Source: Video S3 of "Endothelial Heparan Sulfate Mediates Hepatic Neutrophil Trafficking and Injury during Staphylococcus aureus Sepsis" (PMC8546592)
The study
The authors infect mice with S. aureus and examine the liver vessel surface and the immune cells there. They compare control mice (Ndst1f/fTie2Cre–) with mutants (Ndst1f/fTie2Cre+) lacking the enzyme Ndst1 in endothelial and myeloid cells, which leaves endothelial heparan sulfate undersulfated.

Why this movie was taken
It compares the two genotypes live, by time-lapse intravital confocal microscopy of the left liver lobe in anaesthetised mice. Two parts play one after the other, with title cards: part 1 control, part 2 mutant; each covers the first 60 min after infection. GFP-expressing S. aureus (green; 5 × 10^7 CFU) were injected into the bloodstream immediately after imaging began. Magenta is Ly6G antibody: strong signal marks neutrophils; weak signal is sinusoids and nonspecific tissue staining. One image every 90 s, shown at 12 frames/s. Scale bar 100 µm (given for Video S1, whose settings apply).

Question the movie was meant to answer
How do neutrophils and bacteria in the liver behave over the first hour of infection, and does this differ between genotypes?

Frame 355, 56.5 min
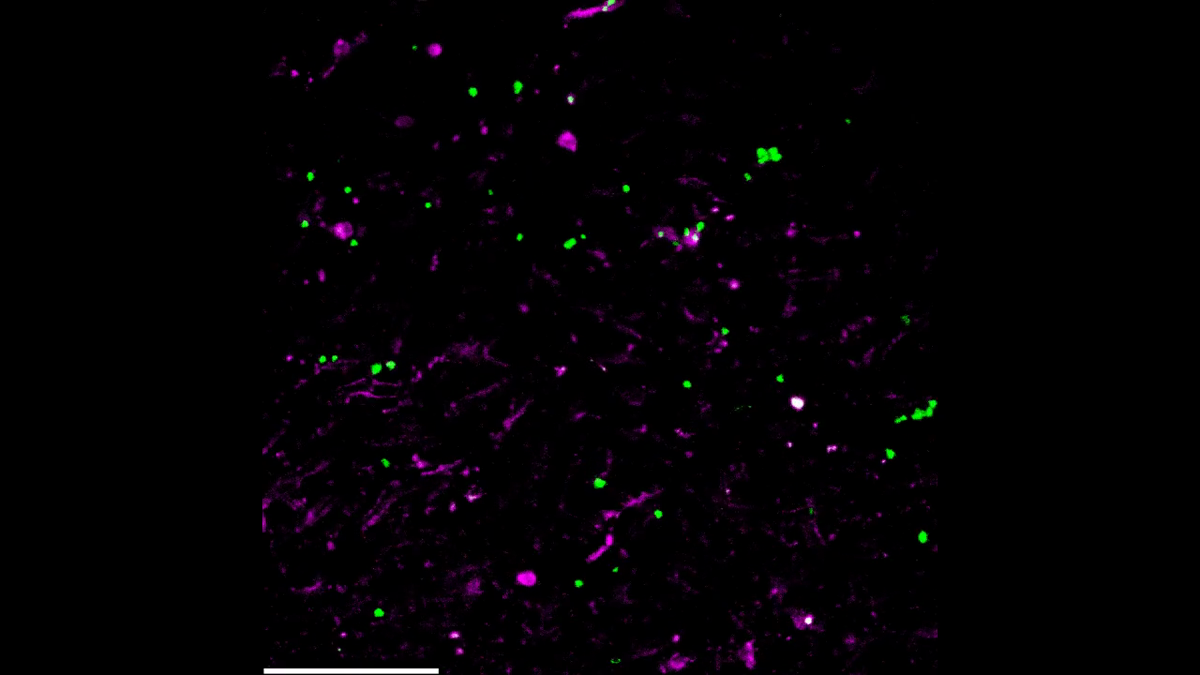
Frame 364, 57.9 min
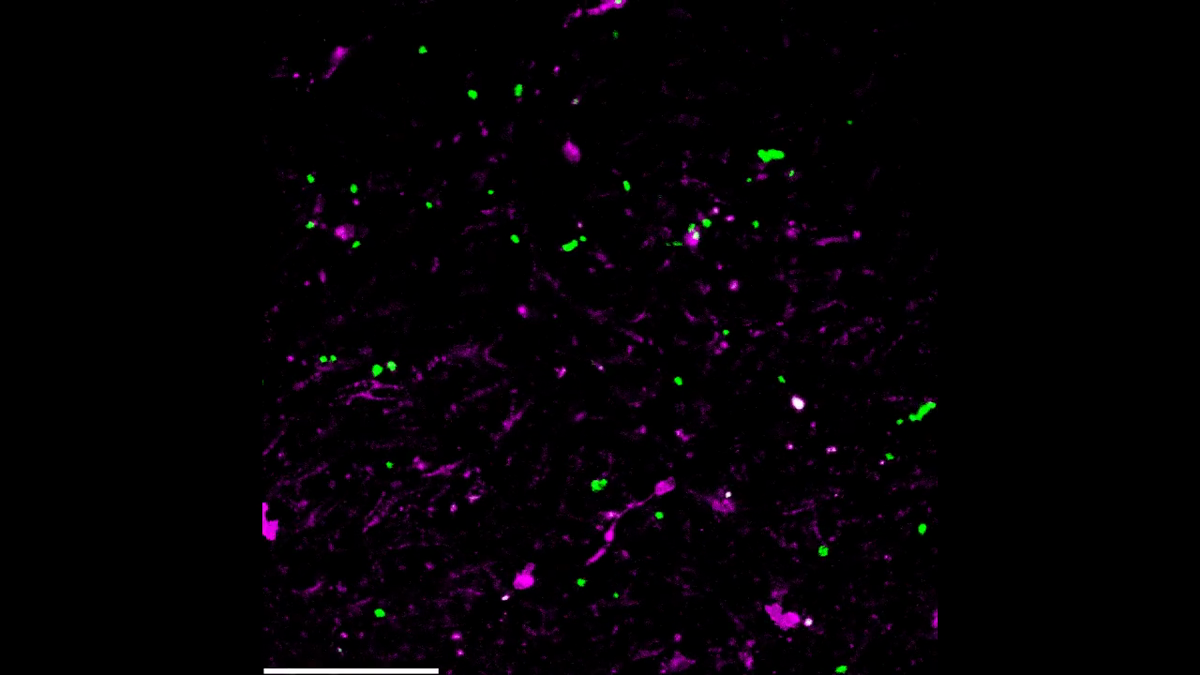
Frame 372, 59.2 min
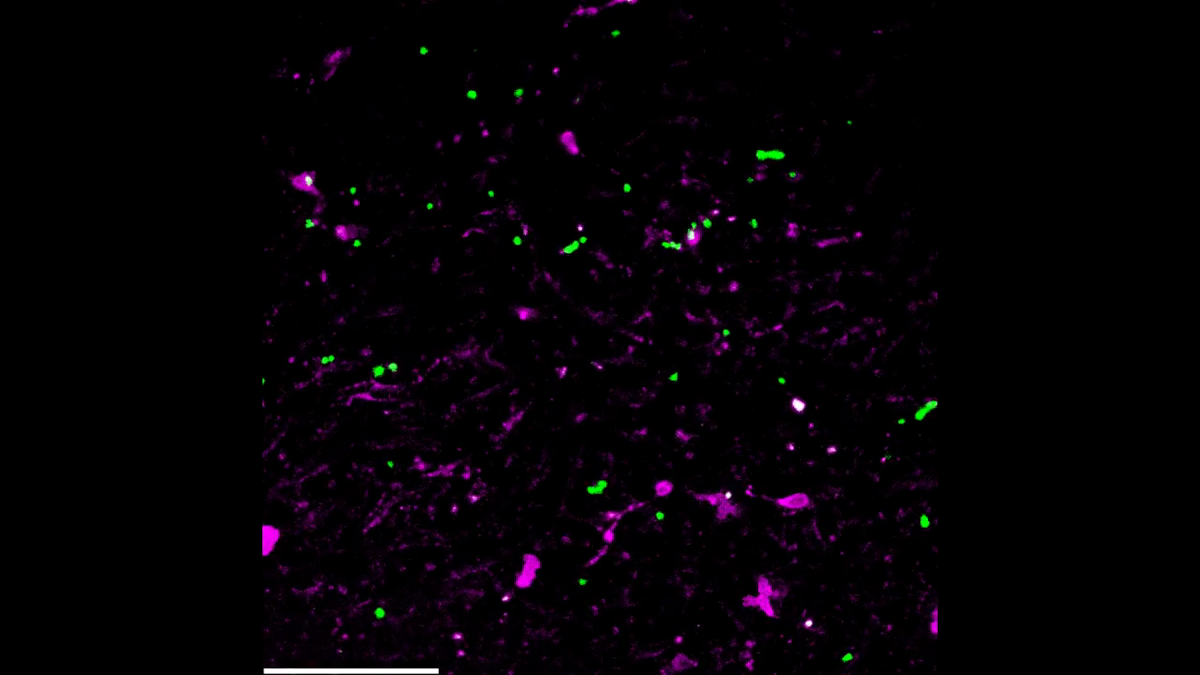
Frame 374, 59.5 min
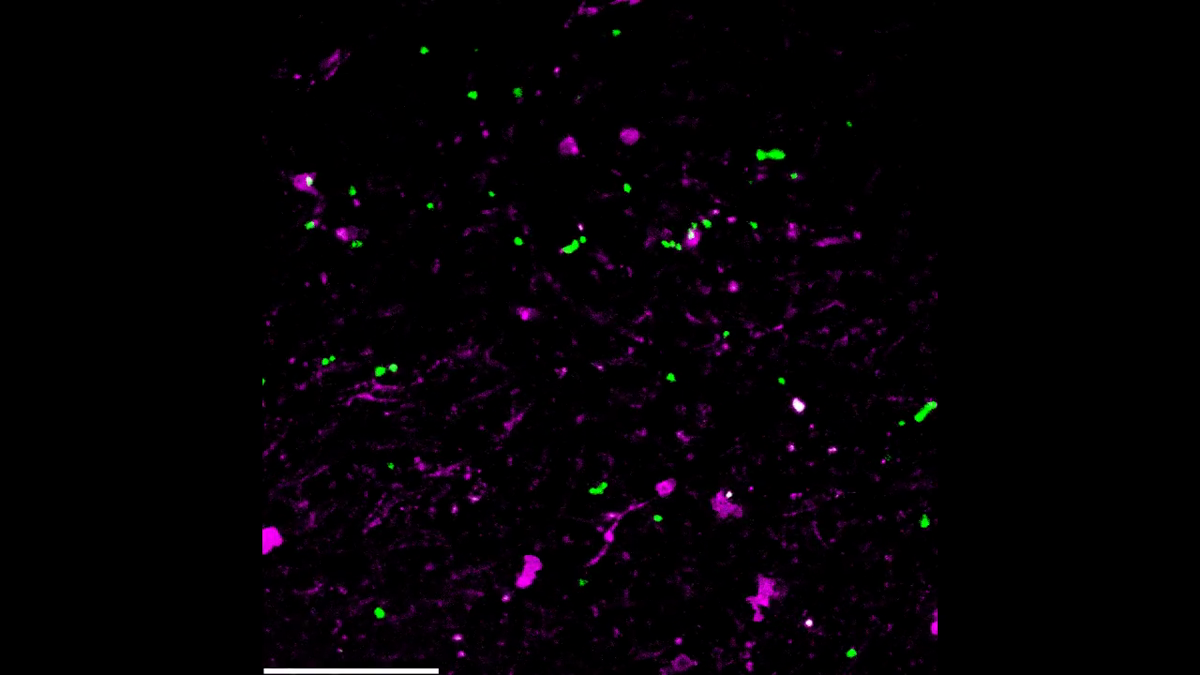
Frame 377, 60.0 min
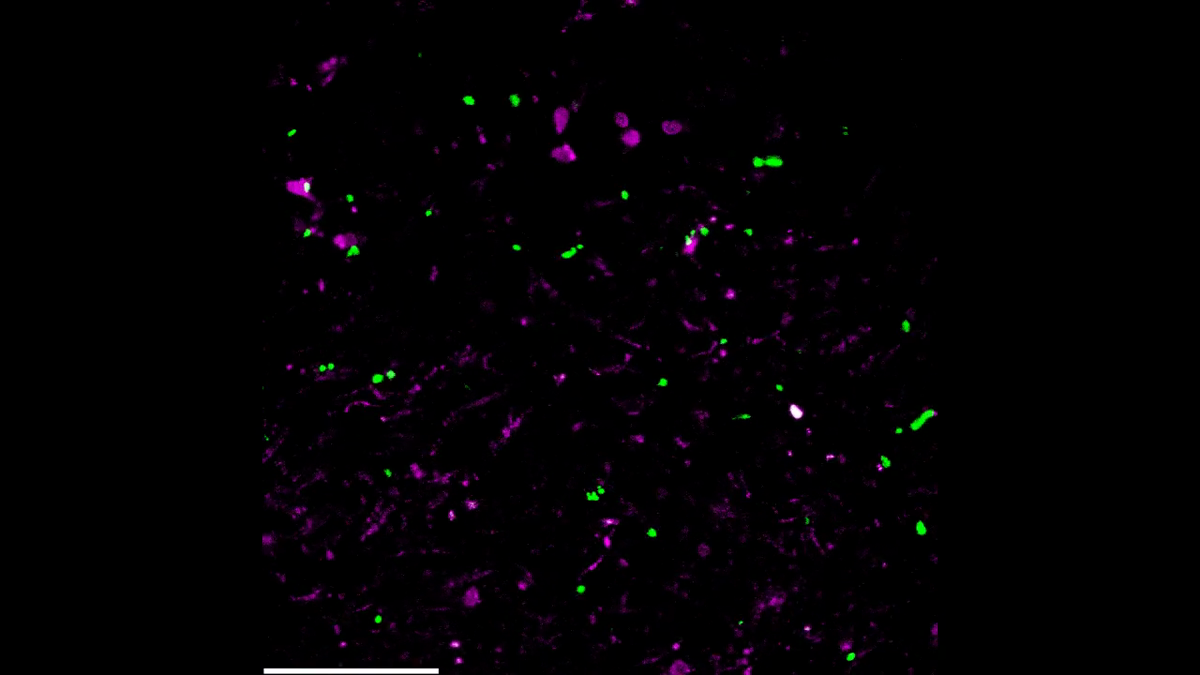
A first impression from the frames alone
Large neutrophils gather beside dual-signal spots rather than beside bacteria. Seen: at 57.9–59.5 min the large, reshaping neutrophils of the lower lobe each sit beside a small spot bright in both channels, while nearby GFP-only S. aureus foci stay bare. The lower-right and central spots stay put as the cells spread and send out arms. Similar dual-signal material was visible before bacteria arrived (52.7 min). Inference: the spots may mark autofluorescent, perhaps pigment-laden or dying, macrophages or hepatocytes that attract or hold neutrophils, so early stopping may follow tissue landmarks more than bacteria. With about three cells, chance is possible.

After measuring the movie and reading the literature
Focus drift reveals neutrophils near fixed glowing specks
In one mutant liver, ten fixed two-colour specks appear together as the image drifts and vanish at one jump, and seven of the ten never have a neutrophil beside them, so the three neutrophils that seemed to gather at specks are better explained by drifting focus than by attraction.

The first reader saw three large neutrophils in the mutant liver, each beside a spot bright in both colours, and proposed that early stopping follows tissue landmarks more than bacteria. What speaks against this comes first. Of 20 fixed dual-colour spots followed in this part, 15 never have a neutrophil within 12 um. Ten spots come on at frames 347-360 and are gone by 379; 7 of those 10 are bare. The three in the report are the other three.

Each image fills two or three video frames, so the flagged frames are about 15-27 min into the mutant part, not 56-59 min.

The spots are real, and most are probably tissue granules. Five of the 20 are present before any green bacterium, and similar ones occur in sterile livers without bacteria. Liver autofluorescence is well described. Which cell holds these granules is untested. Spot B sits inside its cell's outline from frame 360, and ingested bacteria cannot be excluded there; Video S2 shows such a case.

The common cause is best read as focus. Background texture changes smoothly and then breaks at the jump. Ly6G-lit area in the lower field triples, then falls back within two images. Cells B and C fade at the same jump as their spots. There are no depth data, so drift in depth is inferred. Cells A and B grow out of haze in place; cell C is visible eight images before its spot. I saw none of the three travel to a spot.

Once visible, the three cells differ. A touches its spot for five images, then moves to 20.7 um. C stays 8-12 um away. Only B, 1 of 3, keeps contact through the window.

Chance is not cleanly excluded, in either direction. In the flagged images closeness exceeds random places (p 0.009-0.038) and Ly6G-only puncta in the same plane (p=0.049). Against bright, vessel-like places it does not (0.161 v 0.089, p=0.13); nor does it in Video S1 (p=0.17), the control part (p=0.06-0.07) or sterile livers. Shared depth alone would not beat the puncta, so vessel location and selection of the window must share the explanation, or a weak tendency exists. The same approach detects planted spots.

The source paper plots neutrophil counts and rates and notes nonspecific staining; in the passages and Figs 3-5 and S2 I found no granule analysis and no mention of drift. What remains is a caution for this one movie: the number of neutrophils visible rises and falls with focus.

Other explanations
(1) Landmark cells hold or attract neutrophils. For: B contact; dwell ratios above 1 in all infection sets. Against: 15 of 20 spots bare, A leaves, C gap, p 0.06-0.27 on the vessel-like null, none in sterile livers. About 7%.
(2) Spots are S. aureus inside neutrophils. For: this occurs in S2. Against for A: fixed after its neutrophil leaves, and visible at frame 350 when the nearest segmented cell is 33 um away. Cannot be excluded for B, or for an upper-left spot (309,173) that lies inside a cell and survives the jump. About 5% as the general account.
(3) Ly6G bleed-through into green. Against: saturated cell bodies show almost no green. About 2%.
(4) Spots newly made during infection. Against: 5 of 20 are there before bacteria; 10 of 10 that came on in the window vanish at the jump. About 1%.

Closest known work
Nearest opened: PMC6960139 (passages): liver autofluorescence has several sources (vitamin A in stellate cells, NADH in hepatocytes, metabolites, fatty acids), strong under UV/488 nm. Same: fixed glowing material in liver intravital imaging. Differs: fatty liver; no test of neutrophil spacing.
PMC8546592 (opened): source, no spot analysis.
PMC4389265 (opened, passages): intravenous MRSA caught at once by Kupffer cells, neutrophils enter sinusoids; green hepatocyte autofluorescence. No granule-neutrophil relation.
PMC7527534 (opened, passages): review; autofluorescence as obstacle, neutrophil swarming at burns.
PMC10624656 and PMC9619110 (search results only): lipofuscin-like signal in microglia confounds labels; autofluorescence marks skin macrophages.
Left as new: only a caution about this one movie. No paper measuring neutrophil arrest at autofluorescent liver granules came up in 7 searches.

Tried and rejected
A loose cell mask gave, at frame 364, median 13.8 um v 42.2 random, p<0.001, and p 0.001-0.018 whole-field at frames 355-374; it counted spot D as a cell and included dual signal inside cells, so it was rejected, but in the lower field alone p was 0.011-0.20. The persistence filter gave p 0.003-0.05 in 8 of 10 sampled S1 images; its mask admits bright sinusoid wall. Under the strict mask only 2 of 19 S1 tests were at or below 0.02. Per-image p values are not independent, hence pooling. The bright-vessel mask is set by brightness and holds every spot by construction: a stand-in for sinusoids, possibly conservative. Bacteria were near the random level: medians 34-49 um v 38-54. Uncorrected fixed windows made spot E seem lost at 377; drift correction shows it persists.

